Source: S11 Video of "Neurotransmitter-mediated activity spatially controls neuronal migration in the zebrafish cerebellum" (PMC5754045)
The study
The authors film tegmental hindbrain nuclei neurons (THNs), which arise at the upper rhombic lip of the developing cerebellum and migrate along the midbrain-hindbrain boundary, in live zebrafish embryos. They use optogenetics and drugs to test whether membrane polarization and neurotransmitters affect this migration.

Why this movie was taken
It is part of a drug screen, here of the glutamate system. THNs express GFP (shown in grey) in atoh1a:KalTA/4xUAS-GFP embryos, embedded laterally at about 27-34 hours post fertilization. Three panels, presumably separate embryos: control (left; 1% DMSO in this assay), CNQX (middle; 20 µM, blocks AMPA-type glutamate receptors) and NMDA (right; 300 µM, activates NMDA-type glutamate receptors). Coloured dots are added labels marking individual cells. Confocal imaging in 5 µm z-steps, one time point every 10 min; clock in h:min, 00:00 to 03:50. Scale bar 25 µm. The panels carry no anatomical labels.

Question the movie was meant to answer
Does blocking AMPA receptors or activating NMDA receptors change how THNs migrate, compared with control?

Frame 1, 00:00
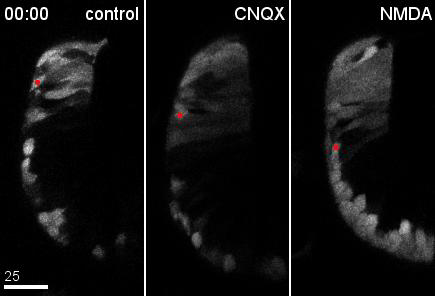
The cerebellar upper rhombic lip is supplying tegmental hindbrain neurons. THNs are known first to cross the developing cerebellum to the midbrain-hindbrain boundary and then to follow it ventrally (PMC6132429); most of the path seen here belongs to that second leg. GFP driven by atoh1a:KalTA fills progenitors and, because the protein persists, the neurons they generate. The panels carry no anatomical labels, but the dorsal block of tightly packed, elongated cells most likely holds the lip, at its corner farthest from the boundary, together with cells spanning the cerebellar wall or crossing it; I call the block "the lip" for short. The rounder cells strung along the curved edge below are probably second-leg THNs, those at the bend nearing the ventral hindbrain.

In other migrating neurons, such as cerebellar granule cells, glutamate receptors can tune movement by depolarizing the membrane and admitting calcium. CNQX tests whether THNs need AMPA-receptor input; NMDA tests whether extra NMDA-receptor drive alters their speed or route.

Migration is already under way in all three embryos, since cells occupy the path from the start. The stream is sparse in control and CNQX and nearly continuous with NMDA, which may reflect stage or patchy UAS expression. The marked cells start beside the lip in control and CNQX, but at the head of the stream's dorsal end with NMDA. Displacement from each start can be compared, but with caution, because transmitter effects on THN speed differ by region along the boundary (PMC6132429).

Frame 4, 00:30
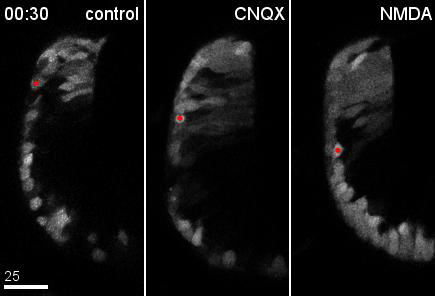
The marked neurons have barely advanced in any of the three embryos: each ends about 1-2 µm from its start, and the control cell slid roughly 3 µm ventrally by 00:20 and then came back, so this is no larger than jitter or tissue drift. No drug effect can be read yet. THNs may be pausing while they rearrange their cytoskeleton and adhesions before leaving the lip, since many migrating neurons move in bouts.

The unmarked neurons show more change. In control, a cell just ventral to the lip starts with a process pointing into the tissue and becomes compact and aligned with the path, as if withdrawing it before joining the stream, though a focal shift could hide the process. With CNQX, a dim cell at the lip's ventral border extends several micrometres farther ventrally, so AMPA-receptor blockade has evidently not frozen the population. With NMDA, the ventral neurons remain closely packed and nearly stationary, perhaps already settling.

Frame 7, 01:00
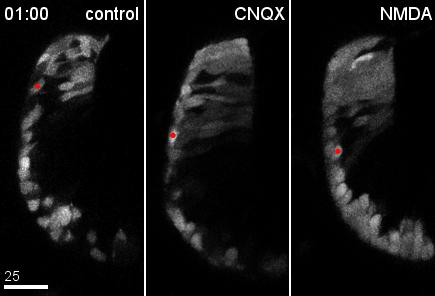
With CNQX, the marked THN has begun sustained ventral migration. It covers about 11 µm in 30 minutes, in three successive ventral steps, closing on the dim cell ahead, whereas cells farther down the path shift much less, so whole-embryo drift cannot explain its advance. This THN can therefore migrate with AMPA receptors pharmacologically targeted, at roughly 20 µm/h for now, though one cell cannot exclude a subtler effect on speed.

The control neuron moves only about 2 µm, but it changes from rounded to elongated along the path, probably polarizing before it moves its nucleus. The unmarked cell just ahead also stretches, and the ventral cluster keeps changing shape, so the stream is still active.

The NMDA-treated neuron stays in place behind a compact row of cells. Receptor activation could be restraining it, but so could crowding, a pause or its later position. With the control neuron also nearly stationary, the difference cannot yet be assigned to NMDA.

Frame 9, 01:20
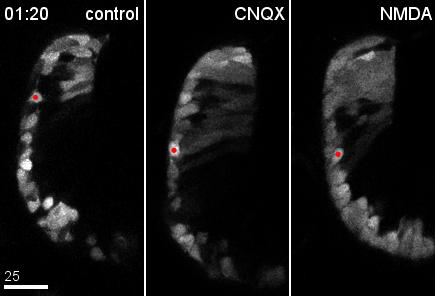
The control THN has now begun to migrate. It travels ventrally about 6-7 µm in 20 minutes, in two similar steps, while neurons farther down the path hold their positions. It stays slender during the first step, then its soma looks rounder and brighter, with a thin process still reaching back toward the lip. This sequence supports the earlier idea that it polarized before moving its nucleus, probably by cytoskeletal forces drawing the soma along the path.

The CNQX-treated THN shifts about 8-9 µm, but the lip and ventral neurons move roughly 5 µm the same way, so drift accounts for most of this. Its own advance is nearer 3 µm, a slower phase than its previous run. Since a registration break crosses this embryo at 01:10, apparent rearrangements at its lip are unreliable.

The NMDA-treated THN gains only 1-2 µm behind its packed neighbours. With control now moving, its lag is more noticeable, but its later position and crowding remain alternatives to receptor activation.

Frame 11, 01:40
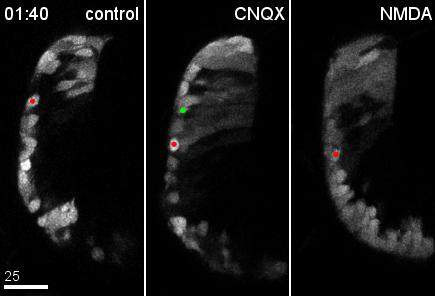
The control THN keeps migrating but decelerates, gaining about 2 µm and then 1 µm ventrally and closing on the neighbour ahead, which stays put. A fast phase giving way to a slow one supports the bout-like movement suggested earlier; contact or crowding with the stream may contribute.

The CNQX-treated THN appears to retreat, but the lip and ventral neurons shift dorsally with it, reversing much of the earlier drift. Relative to the lip, it has advanced roughly 2-3 µm; relative to neurons farther ahead, almost nothing, so its progress is uncertain. The slower phase continues, but with control slowing too, it is not evidence for an AMPA-receptor requirement. Neurons ahead change from a slender, drawn-out form to separate rounded somata, perhaps as they retract processes, though focus may contribute. A second THN is now marked at the lip's ventral edge, next to an inward-pointing elongated cell, providing an early starting point for tracking.

The NMDA-treated THN makes no measurable ventral progress behind its packed neighbours, so its stall persists, still without separating drug from crowding.

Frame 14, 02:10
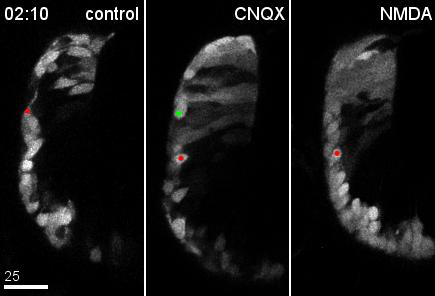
The control THN keeps migrating. It moves about 6 µm, mainly ventrally and slightly toward the outer edge of the stream, at roughly 2 µm per frame, until it abuts the neighbour ahead. By 02:10 a thin process about 12 µm long trails toward the lip, so the soma is probably advancing faster than its rear detaches.

The CNQX-treated THN has sped up again: it shifts about 8 µm ventrally, mostly by 01:50, while neurons far ahead shift only 1-2 µm. In the last 10 minutes it shifts about 3-4 µm inward with no ventral gain. The lip and the ventral neurons do not move inward with it, so this is not a shift of the whole image; it may be skirting neighbours. Its renewed run argues against AMPA receptors being essential. The second marked THN moves only about 2 µm and elongates along the path, possibly polarizing to leave.

The NMDA-treated THN makes no net progress. Rounded cells now stand out behind it, possibly queueing from the lip, so it remains hemmed in and its stall could be drug effect or crowding.

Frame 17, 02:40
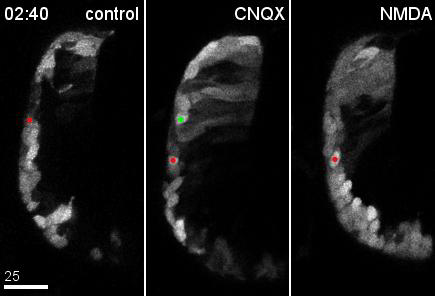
The control THN gains about 5 µm ventrally as a step, a 10-minute pause and a larger step, while the ventral cluster stays put, so its movement remains saltatory and, in this interval, exceeds that of the other marked THNs. Its thin trailing process is no longer distinct by 02:40, and a faint, broader strand spans the gap to the lip, perhaps a following cell. The elongated cells crossing the inner part of the control lip largely vanish between 02:10 and 02:20, leaving a few thin strands, while cells at its outer rim remain. So many cells departing within 10 minutes is unlikely; a local change of focal plane probably removed them from view, and may also have hidden the trailing process.

The first CNQX-treated THN returns to the outer path by 02:20 and then holds, about 1 µm beyond its 02:10 level, so its inward move was a transient excursion. Neurons ahead line up in single file. The second marked THN advances about 3 µm, mostly after 02:30, without matching ventral lip drift, so departure continues despite AMPA-receptor blockade.

The NMDA-treated THN finally gains about 3 µm, mostly by 02:20, and appears elongated along the path while the neurons ahead barely move. NMDA therefore has not immobilized it; slow advance still fits drug restraint or crowding.

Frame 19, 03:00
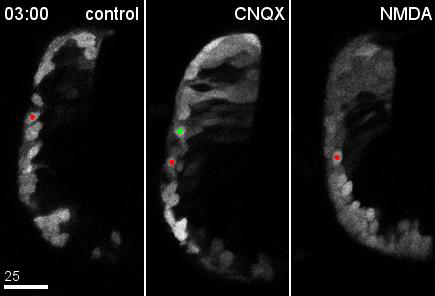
The second marked CNQX-treated THN is now leaving the lip. It travels ventrally about 7 µm in two similar steps, while the lip and the bright ventral neurons barely shift, so this is its own migration at roughly 20 µm/h. Its earlier elongation probably was polarization for departure. The first CNQX-treated THN gains only 1-2 µm, so the follower closes on it. Two neurons in one embryo have thus run at different times under blockade, favouring cell-by-cell timing over dependence on AMPA receptors.

The control THN pauses, within about 2 µm of its place, behind its neighbour. The faint strand behind it resolves into a rounded THN clear of the lip, supporting the following-cell interpretation. Neurons ahead look more separate, one with a thin inward process, and a ventral neuron's process disappears, perhaps by retraction or loss of focus.

The NMDA-treated THN makes no net advance. Since control also pauses, this interval adds no evidence for drug restraint.

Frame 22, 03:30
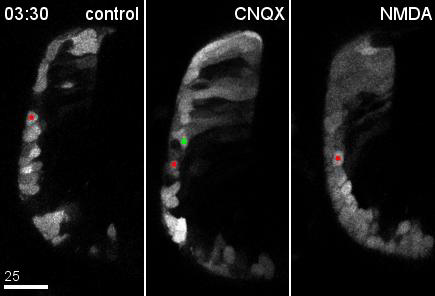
Departure from the lip continues under CNQX, while the leading marked THNs in all three embryos are in slow phases. The second CNQX-treated THN gains about 6 µm ventrally in unequal steps, ending with a slight inward shift beside its neighbours. The first gains only about 1 µm, so their spacing along the path falls from about 18 to 13 µm: successive neurons bunch up when one slows. Farther ahead, a slender neuron shortens and packs against its bright neighbour, probably drawing its rear in.

The control THN is stationary behind its neighbour, which is compatible with crowding. The rounded follower creeps about 5 µm ventrally, narrows on a thin strand and is gone from the gap by 03:30. A dim soma then shows beside the marked THN's inner side; it may be the follower, slipping alongside at a different depth, though the two views cannot be linked, and simple loss of focus would also fit. Behind it, the lip's ventral tip extends by 4-5 µm, mostly by 03:20, probably another elongated neuron setting out, though some of this may be drift of the lip itself.

The NMDA-treated THN also stays in place behind packed neurons. With the control equally still, this pause cannot be assigned to NMDA.

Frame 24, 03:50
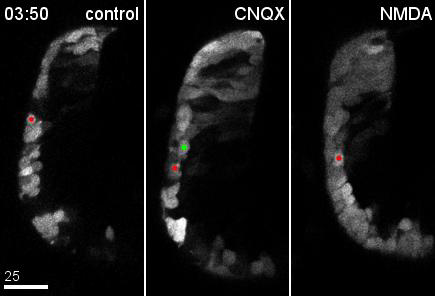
With CNQX, neurons keep leaving the lip. An unmarked cell just behind the second marked THN begins as part of a column joined to the lip and becomes a separate oval soma, its leading end about 4 µm farther ventrally. It is probably freeing its rear as it departs. The two marked THNs advance about 3 and 2 µm by 03:40, then pause. Ahead, a thin strand spans a new gap behind the brightest neuron, consistent with a stretched process or contact.

In control, the lip's ventral tip extends another 3-4 µm, mostly after 03:40, while the marked THN gains only 1 µm. The NMDA-treated THN is again stationary.

Over the movie, the marked control THN and both marked CNQX-treated THNs make saltatory runs totalling some 20 µm or more, so CNQX did not prevent migration. The NMDA-treated THN advanced only several micrometres, but its later starting position, crowding and single-cell sample leave inhibition by NMDA unproven.

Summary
Tegmental hindbrain neurons emerge from the atoh1a-expressing dorsal block that holds the rhombic lip, probably polarize along the midbrain-hindbrain boundary, and advance ventrally in runs and pauses toward neurons already lodged at the ventral bend. The streams were populated from 00:00.

The marked control neuron moved only about 2 µm in the first hour. It then migrated about 14 µm by 02:10, trailing a thin process, gained another 5 µm by 02:40, and then stayed behind its neighbour, totalling about 21 µm by 03:50. The first CNQX-treated neuron began sustained migration between 00:30 and 01:00, slowed after 02:10, and covered about 30 µm; the embryo's drift around 01:20 was reversed by 01:30, so little of this is drift. A second, marked at 01:40, elongated at the lip, ran from about 02:30, and travelled about 19 µm between 02:10 and 03:50, closing on the first. The NMDA-treated neuron, starting farther along behind packed cells, advanced only about 6 µm.

Meanwhile, control and CNQX lips kept releasing or extending cells ventrally, while ventral clusters moved little.

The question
The movie answers the question partly. CNQX does not prevent migration: two marked neurons leave and advance at different times (00:00 to 02:10 for the first, 02:10 to 03:50 for the second). The first covers about 30 µm against 21 µm in control, so blockade shows no sign of slowing THNs and may even speed them, but single cells cannot establish that. AMPA-receptor activity is therefore unlikely to be essential, assuming the drug reached its target.

NMDA remains unresolved. Its marked neuron moved about 6 µm against 21 µm in control (compare 00:00 with 03:50). In the authors' companion film of drift-corrected tracks, the highlighted NMDA cell also barely moves, so slow progress there is not a drift artefact. But the marked neuron began farther along in a crowded stream, transmitter effects on THN speed are known to vary by region along the boundary (PMC6132429), and control also stalled once behind a neighbour (02:40 to 03:50). With one embryo per condition and few tracks, modest speed effects in either direction cannot be judged.

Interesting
1. Neurons slow and bunch behind neighbours: control after 02:40, CNQX at 03:00 to 03:50, NMDA throughout. Local crowding or adhesion may set the pace; zebrafish cerebellar granule neurons migrate in chains that depend on Cadherin-2 (PMC2766073), but nothing here reports adhesion. Confidence is moderate. Laser-ablating the neuron ahead should release the follower if so.

2. The control neuron's soma advances while a process about 12 µm long trails toward the lip (02:10). Rear detachment may lag behind soma movement, possibly limited by adhesion. The process is clear, its role uncertain. Membrane, nuclear and centrosome reporters, with cadherin or myosin perturbation, could test this.

3. The elongated cells inside the control lip disappear almost together between 02:10 and 02:20 and do not return, while the outer rim persists as a continuous strip. The abruptness favours a local change of focal plane over departure. Under CNQX, inner cells do not fade overall, although dark gaps between them widen later, so any gradual emptying of the interior is unproven. Confidence is low. Photoconverting inner cells and tracking them through full z-stacks would distinguish these.

